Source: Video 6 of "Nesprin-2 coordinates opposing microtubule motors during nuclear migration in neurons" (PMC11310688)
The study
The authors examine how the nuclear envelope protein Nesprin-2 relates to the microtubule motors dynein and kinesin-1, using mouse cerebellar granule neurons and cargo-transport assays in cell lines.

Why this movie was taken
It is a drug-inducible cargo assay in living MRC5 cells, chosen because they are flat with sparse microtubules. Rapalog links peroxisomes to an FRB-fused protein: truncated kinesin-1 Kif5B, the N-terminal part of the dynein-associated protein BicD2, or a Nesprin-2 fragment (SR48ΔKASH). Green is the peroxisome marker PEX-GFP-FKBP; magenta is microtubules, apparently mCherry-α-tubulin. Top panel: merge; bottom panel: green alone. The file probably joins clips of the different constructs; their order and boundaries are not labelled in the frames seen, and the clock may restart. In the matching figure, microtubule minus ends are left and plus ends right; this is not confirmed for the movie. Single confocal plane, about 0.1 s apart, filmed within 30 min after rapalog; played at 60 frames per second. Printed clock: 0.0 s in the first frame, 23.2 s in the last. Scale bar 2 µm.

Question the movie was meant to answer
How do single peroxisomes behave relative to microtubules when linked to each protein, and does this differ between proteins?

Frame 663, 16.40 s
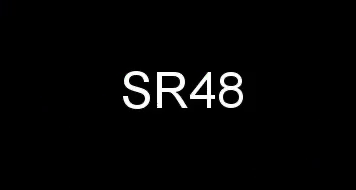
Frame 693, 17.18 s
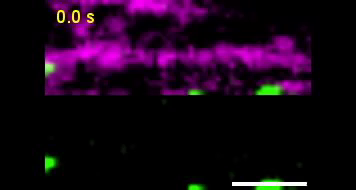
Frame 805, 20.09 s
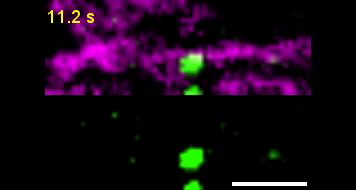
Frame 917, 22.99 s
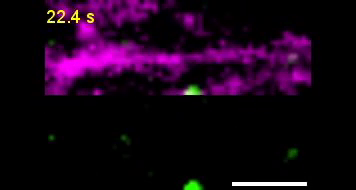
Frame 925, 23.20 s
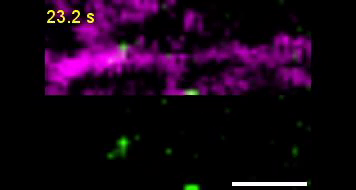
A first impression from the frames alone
A collision may turn one cargo back and set the other moving outward. Seen: the small body stays at nearly the same place from 0.2 to 5.2 s while the bright peroxisome runs up to it at about 0.9 µm/s. The runner abuts it at 4.2-4.6 s and reverses without a clear stall. The small body, still until then, moves the other way, roughly 1.3 µm outward between 5.2 and 23.2 s (about 0.07 µm/s, read from the stills, with flicker). Two objects changing state at one contact is more than a simple reversal. Inference: contact may stall kinesin and let dynein win on the runner, free a held object, or shift motors or membrane to the small body. Its slow speed could also be microtubule growth or weak kinesin recruitment. This is one event, so chance is possible.

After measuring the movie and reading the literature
One peroxisome turns back on meeting another
In one clip, a peroxisome driven by a Nesprin-2 fragment runs outward, reaches a faint peroxisome in its path and turns back, and about two seconds later the faint one begins to creep outward; this is one event, and the same runner turns again later with nothing visible in its way.

Cause cannot be shown here. It would need reversal rates near and away from other cargo in many SR48 cells, and raw z-stacks; neither is available. I have one encounter. Of the runner's two reversals, one is at a contact and one is not.

A Nesprin-2 SR48 cargo binds both kinesin-1 and dynein, so turns are expected. The geometry of the encounter is real. The bright peroxisome runs outward at 0.9-1.3 µm/s, slows to 0.65 µm/s, meets the faint body edge to edge at 4.2-4.6 s and turns back at -0.59 µm/s. The faint body existed beforehand and hardly moved; it is neither noise nor a hot pixel. It later travelled about 1.3 µm outward.

The timing is looser than first read. The faint body held its place until about 6.8 s, two seconds after the runner turned, shifted 0.4 µm as it dimmed, crept at 0.12 then 0.06 µm/s and stopped at about 19 s. It also brightened roughly ten-fold around contact. The field kept its focus, so a local height change is my preferred reading; this is inferred. With clipped, saturated pixels, membrane transfer would look alike, and the identity of the body across the jump is not certain.

Several measurements count against a need for contact. The runner slowed about half a micrometre early. Its second turn had no visible body ahead, in a scan that finds the faint body before the first. By eye, about 8 of 13 published SR48 traces contain runs in both directions, and 3 of 13 turn sharply inward. Its outward run, 2.4 µm, is close to the published mean of 2.48 µm. In favour, the gap is under 0.3 µm for only 9% of the outward path, a post hoc figure. One Kif5B pair met twice with no reversal, one cargo waiting about two seconds; this is weak evidence, because that motor would not be expected to reverse. Other movies are too slow.

The paper plots this runner, with both reversals, as the leftmost trace of Fig. 4F, but does not trace or mention the faint body. Its Discussion suggests reversal at obstacles without data. Figs 4, 5, 6, S3, S4 and S5 contain no contact analysis. The nearest known result, PMC10645962, reports cargo reversing after hitting an obstacle or another cargo in living cells.

I conclude that the encounter is genuine and the reversal ordinary for this cargo. Only the struck body's delayed departure was not found in print, and it is the weakest part.

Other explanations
A. Contact stalls kinesin and dynein then wins (about 35% for the runner, untested). For: timing; 9% coincidence; collision-induced reversals reported in cells. Against: early slowing, one contact-free reversal, many reversals in Fig. 4F, n=1.

B. Membrane or motor transfer (about 7%). For: brightening at contact that outlasts it by 2 s. Against: it dims about 10-fold by 6.8-7 s; runner area does not fall; clipping means a small focal change gives the same record.

C. Microtubule growth or sliding carries the small body (about 20%). For: 0.06-0.12 µm/s is far below SR48 and Kif5B means, 0.93 and 0.58 µm/s. Against: tubulin texture there shows no consistent shift (-5, +4, 0, +1, +3 px between blocks, against about 49 px for the body), though texture tracking is poor.

D. Two different peroxisomes before and after 7 s (about 15%). For: jump with dimming. Against: one persistent track-side peak wherever checked.

E. Projection only, different heights, no contact (about 30%, overlaps with ordinary switching). For: lateral offset, faint fragmented image, single z-plane. No decisive test.

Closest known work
PMC10645962 (passages opened), nearest: label-free tracking in living cells; a dimeric cargo stops at an obstacle and retraces its path, and changes direction on a head-on collision with another cargo. Same: reversal at cargo contact in a cell. Differs: endogenous cargo, no known adaptor, and the passages read do not describe a struck stationary cargo starting to move. What is left as new: only that delayed departure, with Nesprin-2 as the adaptor.

PMC5482975 (passages opened): endolysosomes pass, pause, switch or reverse at microtubule intersections; off-axis motion correlates with obstacles. Differs: no contacted partner followed in the passages read.

PMC10662051 (passages opened): DDB and KIF16B vesicles reverse without regulators. Differs: in vitro, kinesin-3.

PMC13015778 (passages opened): authors' review on cargo moving with microtubules; no collision match.

PMC11310688 (source, opened): speculates on reversal at obstacles.

PMC5888202 (abstract listing only): peroxisome motility and MIRO1; not opened.

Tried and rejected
Spliced or repeated frames: consecutive frames all differ. Whole-field drift: about 0 px, bottom-edge peroxisome steady. Whole-field focus change at contact: proxy steady. Fixed hot pixel mistaken for the small body: signal gone after 8 s. Runner's halo as the whole cause of brightening: it outlasts contact by about 2 s at 0.5-0.7 µm. One-break fit at 5.0 s as proof that motion starts at contact: rejected, since the plateau lasts to 6.8 s. Kif5B encounter as a strong control: only one pair, and the construct would not be expected to reverse.

